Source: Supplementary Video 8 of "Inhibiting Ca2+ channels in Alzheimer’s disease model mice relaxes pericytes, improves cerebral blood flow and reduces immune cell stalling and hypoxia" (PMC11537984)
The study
The authors use two-photon imaging of the cortex of living mice, with blood flow measurements, to study how pericytes (contractile cells on capillaries), calcium channels and blood cells affect cerebral blood flow in APP NL-G-F mice, a knock-in AD model.

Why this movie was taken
It is part of the work on whether circulating white blood cells contribute to stalled flow. Here the vessels are pial (brain surface) vessels of AD mice carrying Iba1-eGFP. Green is eGFP in Iba1-expressing cells; labels in the frames name monocytes in the blood and microglia outside the vessel. Red is Texas Red dye in the blood, showing the vessel lumen. A white arrow is drawn in. The movie opens with a title card; a clock in seconds is printed (1780 sec in the last usable frame). Scale bar 10 µm. The frame interval, and whether there is more than one clip, are not known.

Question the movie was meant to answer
How do monocytes behave inside pial vessels of AD mice, and what does blood flow do where they are?

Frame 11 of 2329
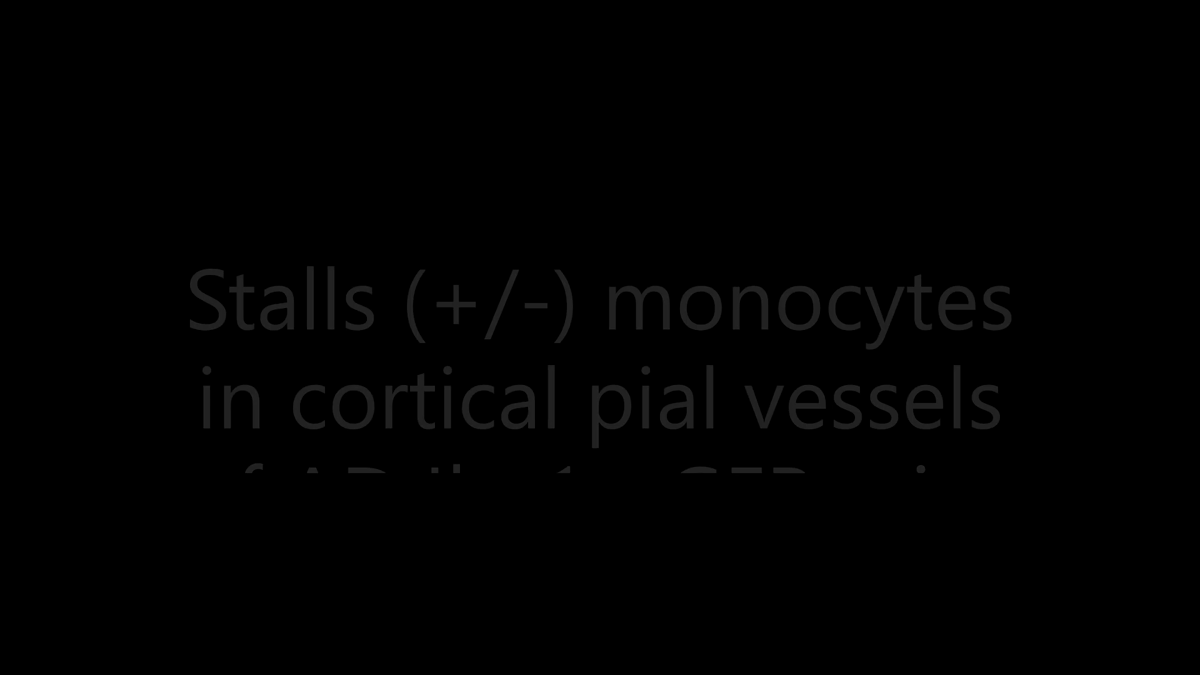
The system is the blood supply at the surface of a living mouse cortex. Pial arterioles feed penetrating vessels and capillaries, and venules drain them; smooth muscle and pericytes set vessel diameter, and so resistance. Endothelium lines each lumen, with the parenchyma and its microglia lying beyond the vessel wall. Red cells normally stream through in single file or in bulk. They exclude Texas Red, which stays in the plasma, so moving dark shadows report flow and stationary ones suggest a stall. Monocytes are larger and stiffer than red cells, and in other vascular beds they roll, adhere and crawl on endothelium through selectins and integrins. Either adhesion or a narrowed lumen could therefore let one obstruct a small vessel. Iba1-eGFP marks monocytes and microglia alike, so position inside or outside the dye-filled lumen must separate them.

In these APP NL-G-F mice, amyloid may favour stalling by constricting vessels through pericytes or by making endothelium stickier, though this movie alone may not separate the two. The title's "Stalls (+/-) monocytes" suggests that blood can stall with or without a monocyte present, so co-occurrence will not by itself prove cause. Only the title card is visible so far, so the state of flow and of the cells is still unknown.

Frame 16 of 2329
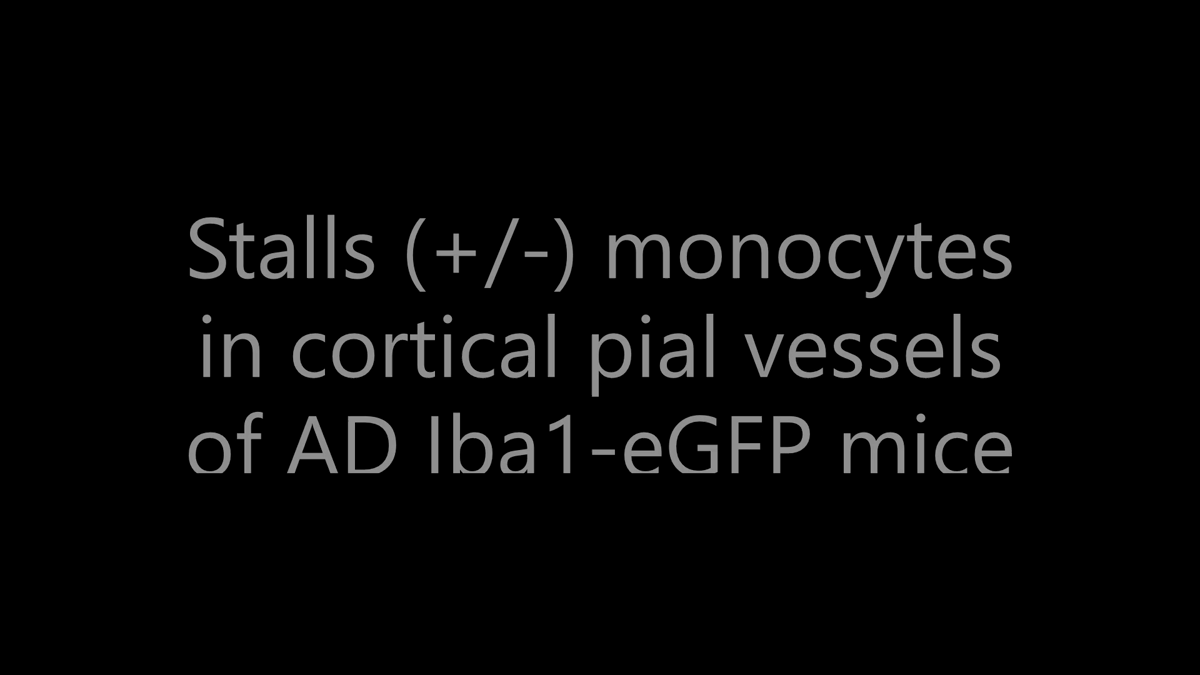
No vessel or cell is in view yet, so neither flow nor monocyte behaviour can be judged over this interval; only the title card has become fully legible, now naming "AD Iba1-eGFP mice".

That genotype adds one caution for what follows. Iba1 is expressed across the monocyte and macrophage lineage, and the brain surface is known from other work to house resident macrophages along pial vessels and in the meninges. An eGFP-bearing cell just outside the dye-filled lumen could therefore be a perivascular or meningeal macrophage rather than a microglial cell, and the reporter alone would not tell them apart. Neutrophils, which have been found plugging cortical capillaries in other AD mouse models, would probably lack eGFP, so a stall without a labelled cell would not rule out a white cell as the plug.

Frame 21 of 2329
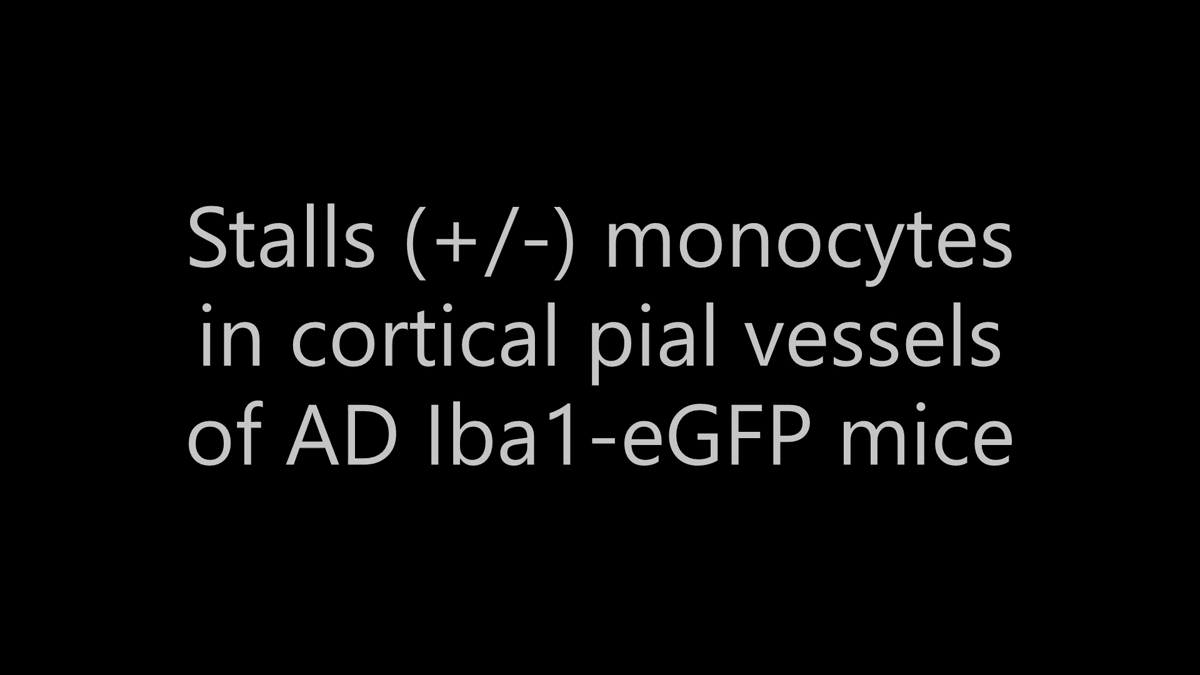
The pial vessels and their blood cells are still out of view, with only the title card showing, so this interval says nothing about flow or monocyte behaviour.

The title does not say whether these pial vessels are arterioles or venules, and that will matter. In other tissues, leukocytes adhere mainly in venules, where shear is low and the endothelium carries more adhesion molecules. A monocyte held in a venule would probably point to adhesion, whereas one held in an arteriole or a narrow branch would make constriction or a physical plug more plausible. Vessel calibre matters too: a monocyte is roughly 10 µm across, so a single cell could block a vessel of about its own width but would leave room for plasma and red cells to pass in a much wider one.

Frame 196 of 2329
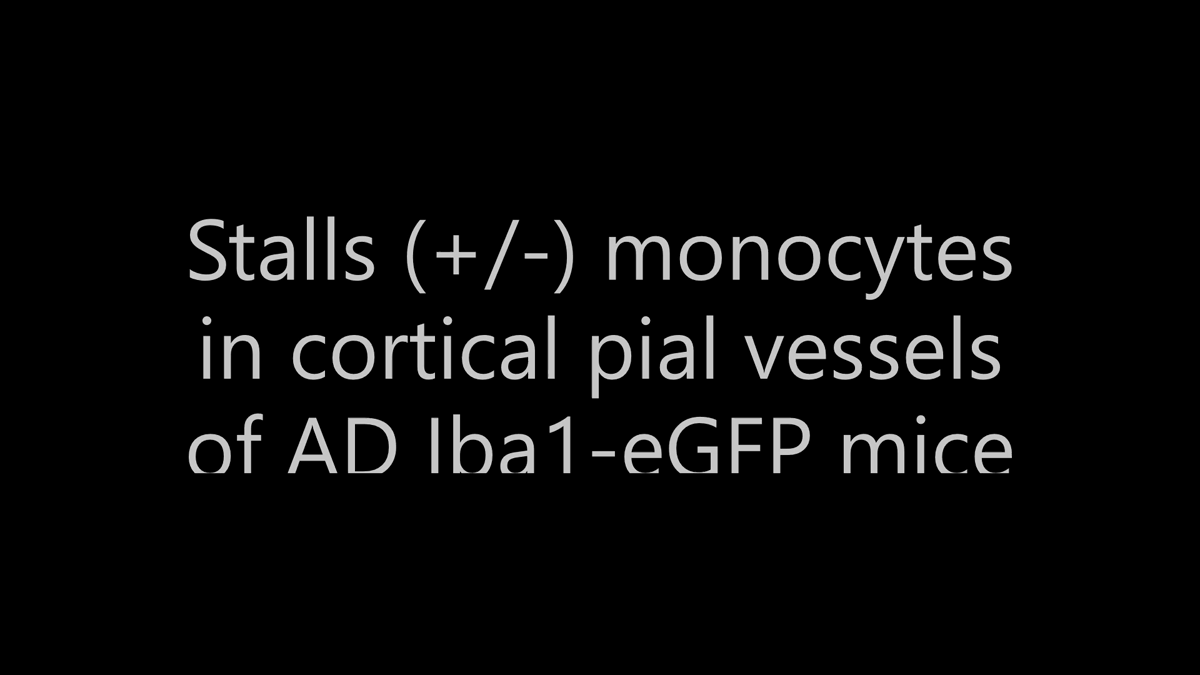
The monocytes and pial vessels have not come into view: the title card holds and then begins to leave, so these frames carry no evidence about flow or adhesion.

One earlier point needs tightening: moving dark shadows report flow only if imaging is fast enough. Red cells in flowing pial vessels typically travel at millimetres per second, so at a slow frame rate they would smear into streaks or an even plasma signal, whereas stalled cells would keep sharp, fixed outlines from frame to frame. Monocyte motion would be easier to read. In other vascular beds, rolling cells move at tens of micrometres per second and crawling ones at roughly ten micrometres per minute, so the printed clock should help separate rolling, crawling and firm arrest once the vessels appear.

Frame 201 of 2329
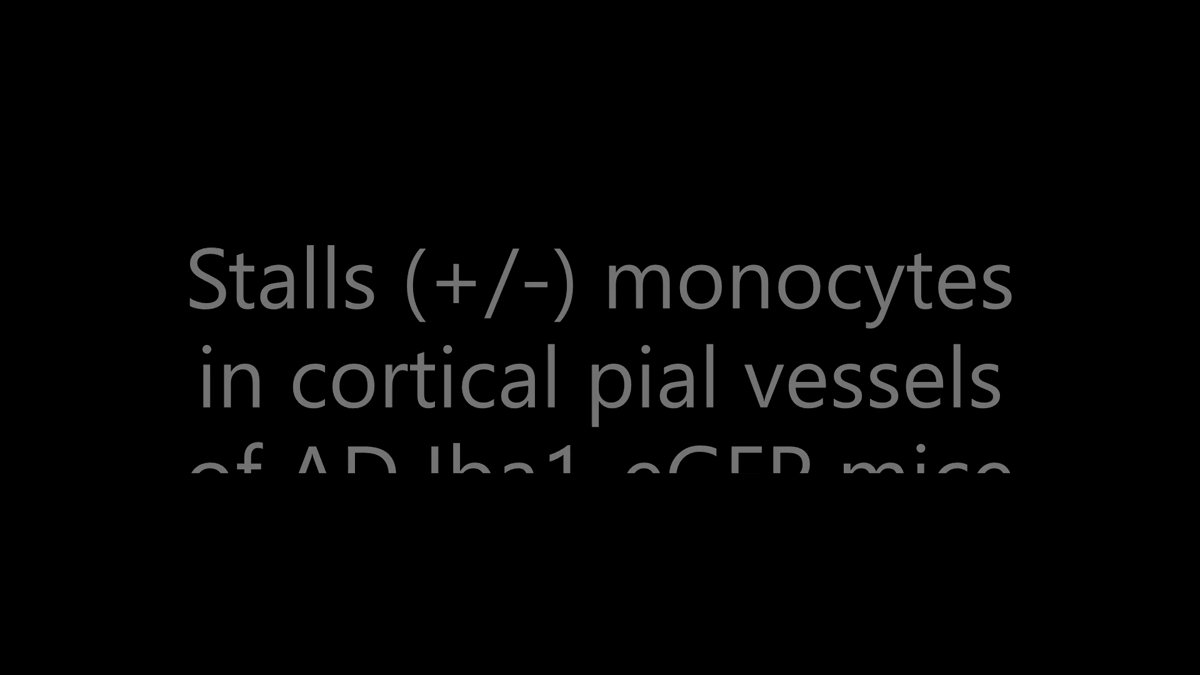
The pial vessels and monocytes are still not in view as the title card fades, so this interval adds no evidence about flow or adhesion.

One more alternative is worth holding ready for stalls without a monocyte. Pial arterioles are known from other work to join one another through anastomoses, and flow in a connecting segment depends on the pressure difference between its two ends. Blood in such a segment could slow, stop or reverse when those pressures balance, or when a vessel outside the field constricts or blocks, with no plug at the site. A monocyte in stopped blood might then be a passenger, held there because nothing is pushing it. The order of events would help: a monocyte arresting before flow fails would favour obstruction, while flow failing first would favour a pressure cause, though neither order alone would be proof.

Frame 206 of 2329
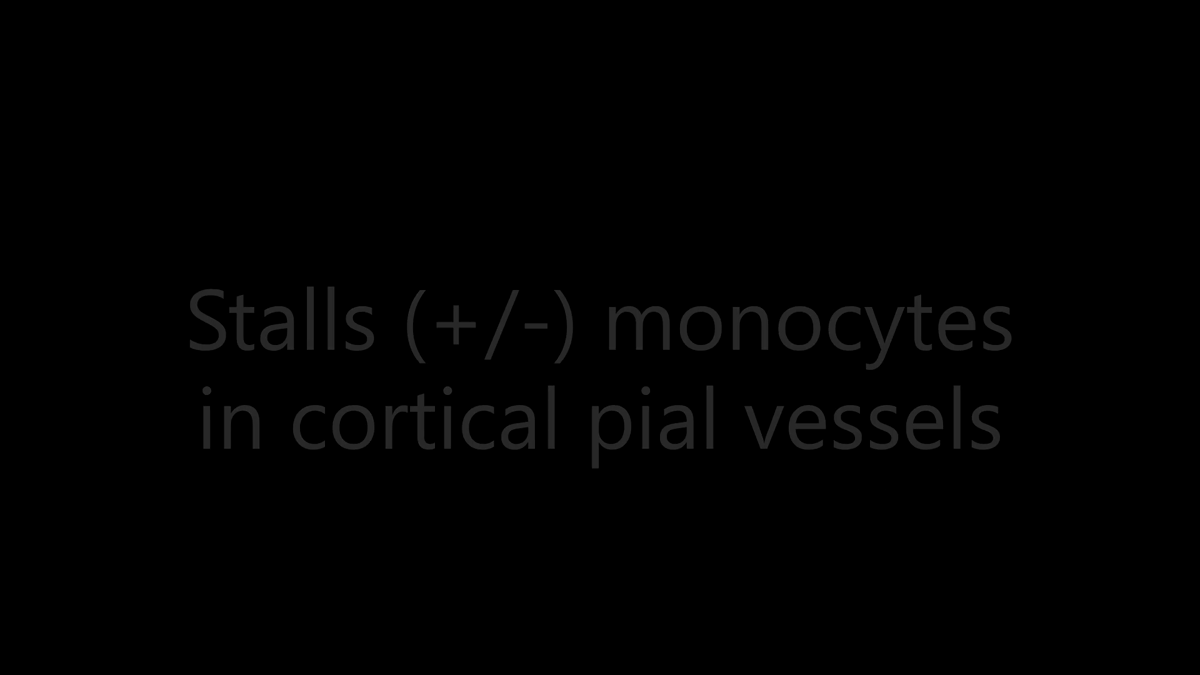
The pial vessels and their monocytes are still not in view, since the title card is only fading out, so flow and cell behaviour remain unknown over this interval.

One further possibility is worth having ready: a monocyte that stays in a vessel need not be stuck. In other vascular beds, patrolling monocytes crawl along the endothelium using integrins, sometimes against the flow. In another AD mouse model, such cells have been reported crawling in amyloid-bearing veins and taking up amyloid. A labelled cell that changes shape and travels upstream, or keeps moving while the blood around it is stopped, would therefore be moving under its own power. A rounded cell that drifts only when the blood drifts would more likely be a passive passenger or plug.

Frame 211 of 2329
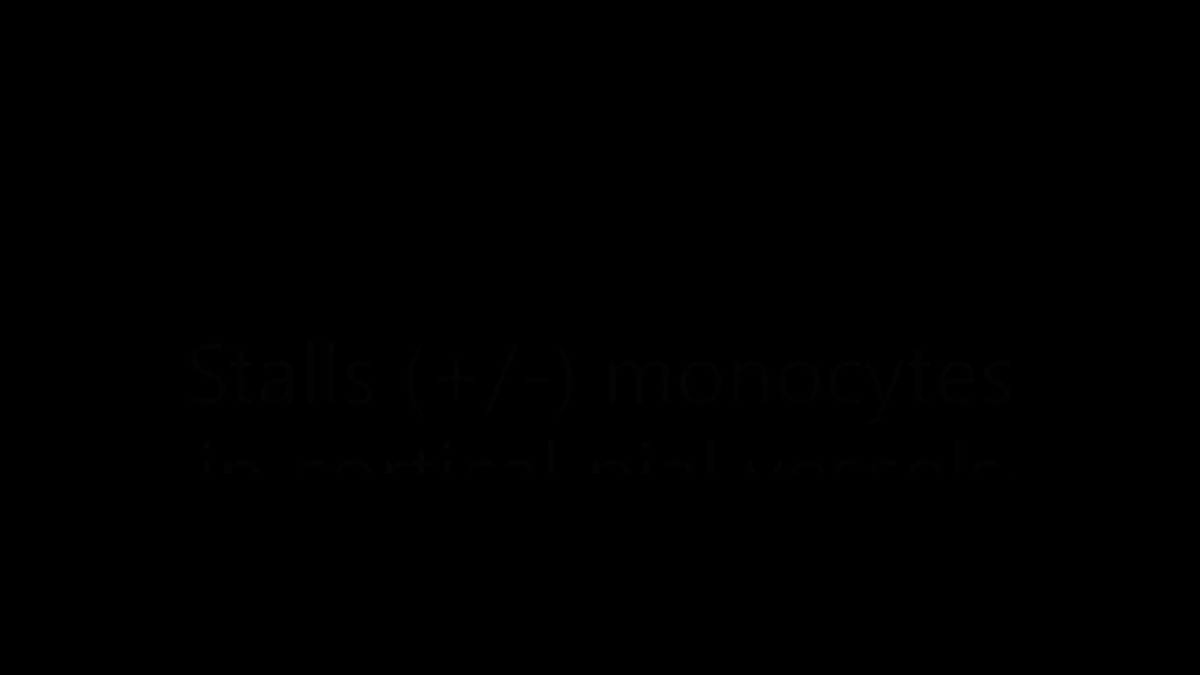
The pial vessels and their monocytes are still out of view, with only a trace of the title left, so this interval gives no evidence of flow, adhesion or arrest. The near-black field is the end of the card's fade, and should not be read as a vessel empty of dye or of labelled cells.

When the vessels appear, a dark lumen will need the same care. Because red cells exclude Texas Red, a stalled segment packed with them could look dark while still full of blood, whereas a stalled segment holding mostly plasma would stay bright. Dye brightness alone would therefore not report flow; whether the cell shadows keep or change their pattern over time would be the better guide.

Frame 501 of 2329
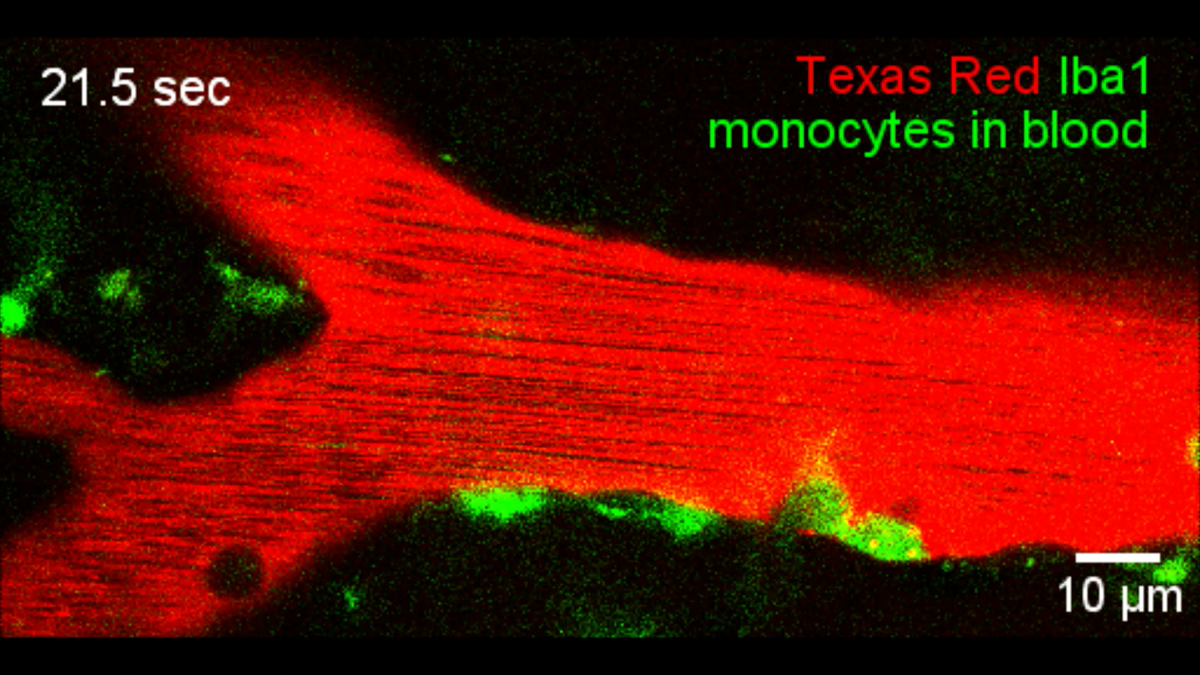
Blood is still flowing through this pial vessel although leukocytes are held on its wall. Red-cell shadows smear into streaks whose pattern never repeats from one half-second frame to the next, including past the Iba1-eGFP cells bulging into the lumen. The trunk is about 30 µm wide, so these cells leave most of it open. A monocyte also rolls along the opposite wall from the junction into the trunk, about 43 µm between 18.0 and 19.5 s, near 30 µm/s on average. If rolling follows the blood, the branches converge here, which makes a venule likely; in a mouse stroke study, pial leukocyte contacts were confined to venules (PMC8818753).

The other leukocytes are in different states. One round eGFP monocyte is present at 0 s and gone by 0.5 s, and another probably covers about 20 µm between 6.0 and 6.5 s, so both are loosely held or carried. The labelled Iba1-negative leukocyte beside them stays, creeping about 2 µm toward the junction in 21.5 s, so adhesion is not limited to monocytes. The bulging cell's extension into the lumen shortens as its body broadens, and a neighbour flattens along the wall, suggesting active remodelling. Cells at the dye's edge could still be perivascular macrophages.

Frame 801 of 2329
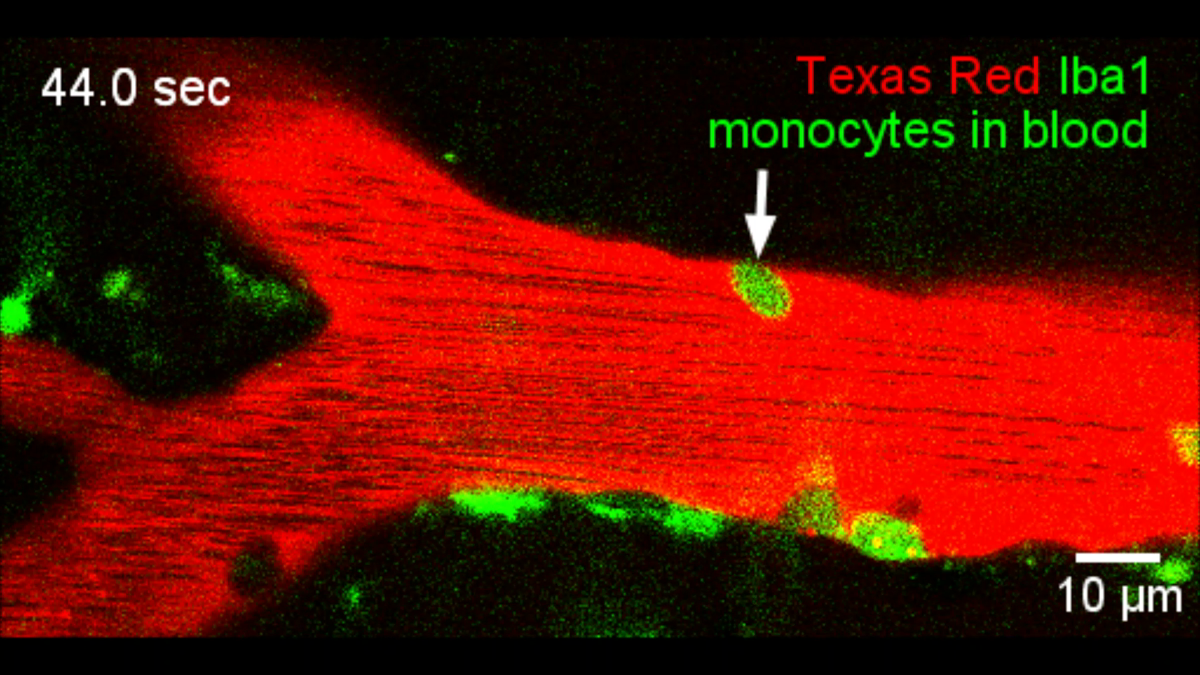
Monocytes continue to roll along the wall opposite the adherent group, a reversible tethering that in other vessels depends mainly on selectins. One arrowed eGFP cell enters from the junction at 23.5 s and covers about 75 µm in 3 s, near 25 µm/s on average. Its pace is uneven: 4–9 µm per half second until 25.5 s, then about 25 µm per half second as it moves a little off the wall, so its tethers probably loosen late. It is gone by 27 s, close enough to the edge of the field to have simply passed out of view. A second covers about 30 µm between 42.5 and 44.0 s, near 20 µm/s. These speeds leave a recognisable cell outline while red cells smear into streaks.

Both travel from the junction into the trunk, in keeping with converging branches and a venule. The Iba1-negative leukocyte creeps the same way, downstream, another 2–3 µm, about 7 µm/min, and becomes less round. That is a typical crawling speed, though shear could also be pushing it. The bulging eGFP cells stay put, their dimmer protrusion still changing shape.

Blood keeps streaming past, so neither rolling nor adhesion is stalling this wide vessel.

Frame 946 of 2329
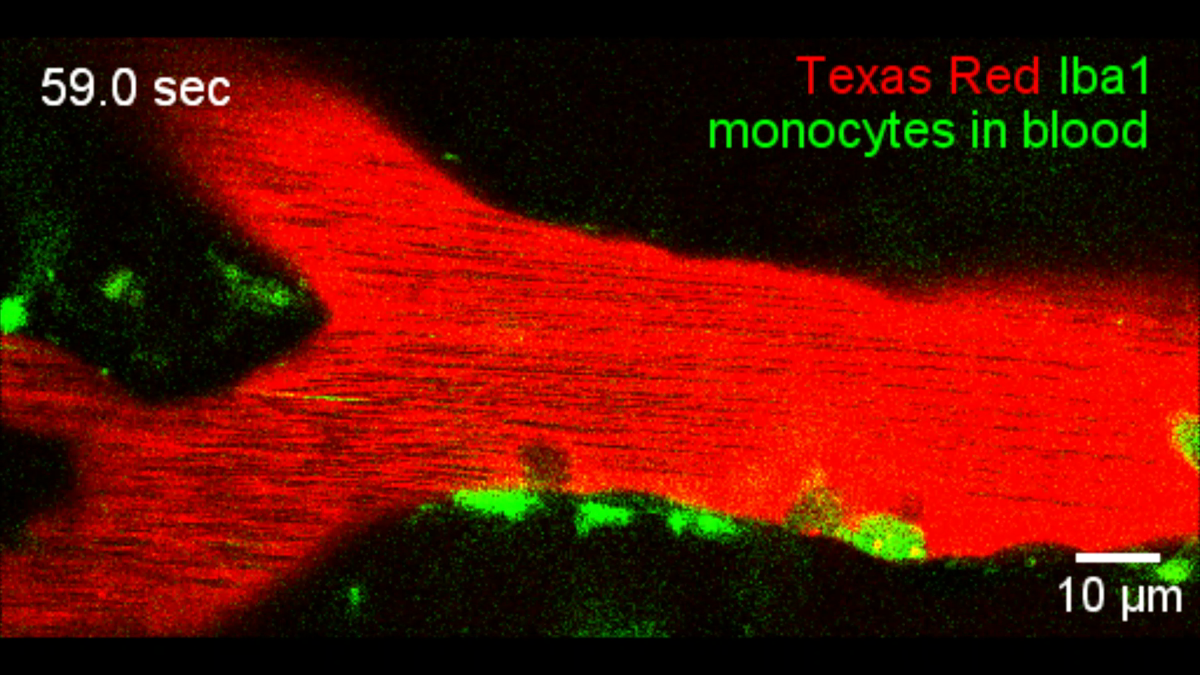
The Iba1-negative leukocyte is losing its hold and passes from arrest to rolling. It barely moves until about 47 s. Another Iba1-negative leukocyte then appears upstream at 46.5 s, rolls up to it, stays in contact with it from about 47.5 to 48.5 s, and moves on past it along the vessel, about 34 µm in 4.5 s. The held cell starts to advance during this contact, under 1 µm/s until about 55 s, then about 8–12 µm/s from 56 s, and reaches the eGFP group by 59 s. The passing cell may have nudged it loose; the timing fits, but one encounter cannot show cause. Shear then probably carried it on weak tethers.

The rolling eGFP monocyte covers about 29 µm between 44.0 and 44.5 s, then about 16 µm in the next half second as it regains the wall. It leaves the field by 45.5 s, so it probably re-tethered rather than being lost to the stream.

The bulging eGFP cells hold firm while their protrusion shortens, so their adhesion is stronger or they lie outside the lumen. Red cells still stream past, and brief thin eGFP streaks are probably labelled cells carried freely: no stall.

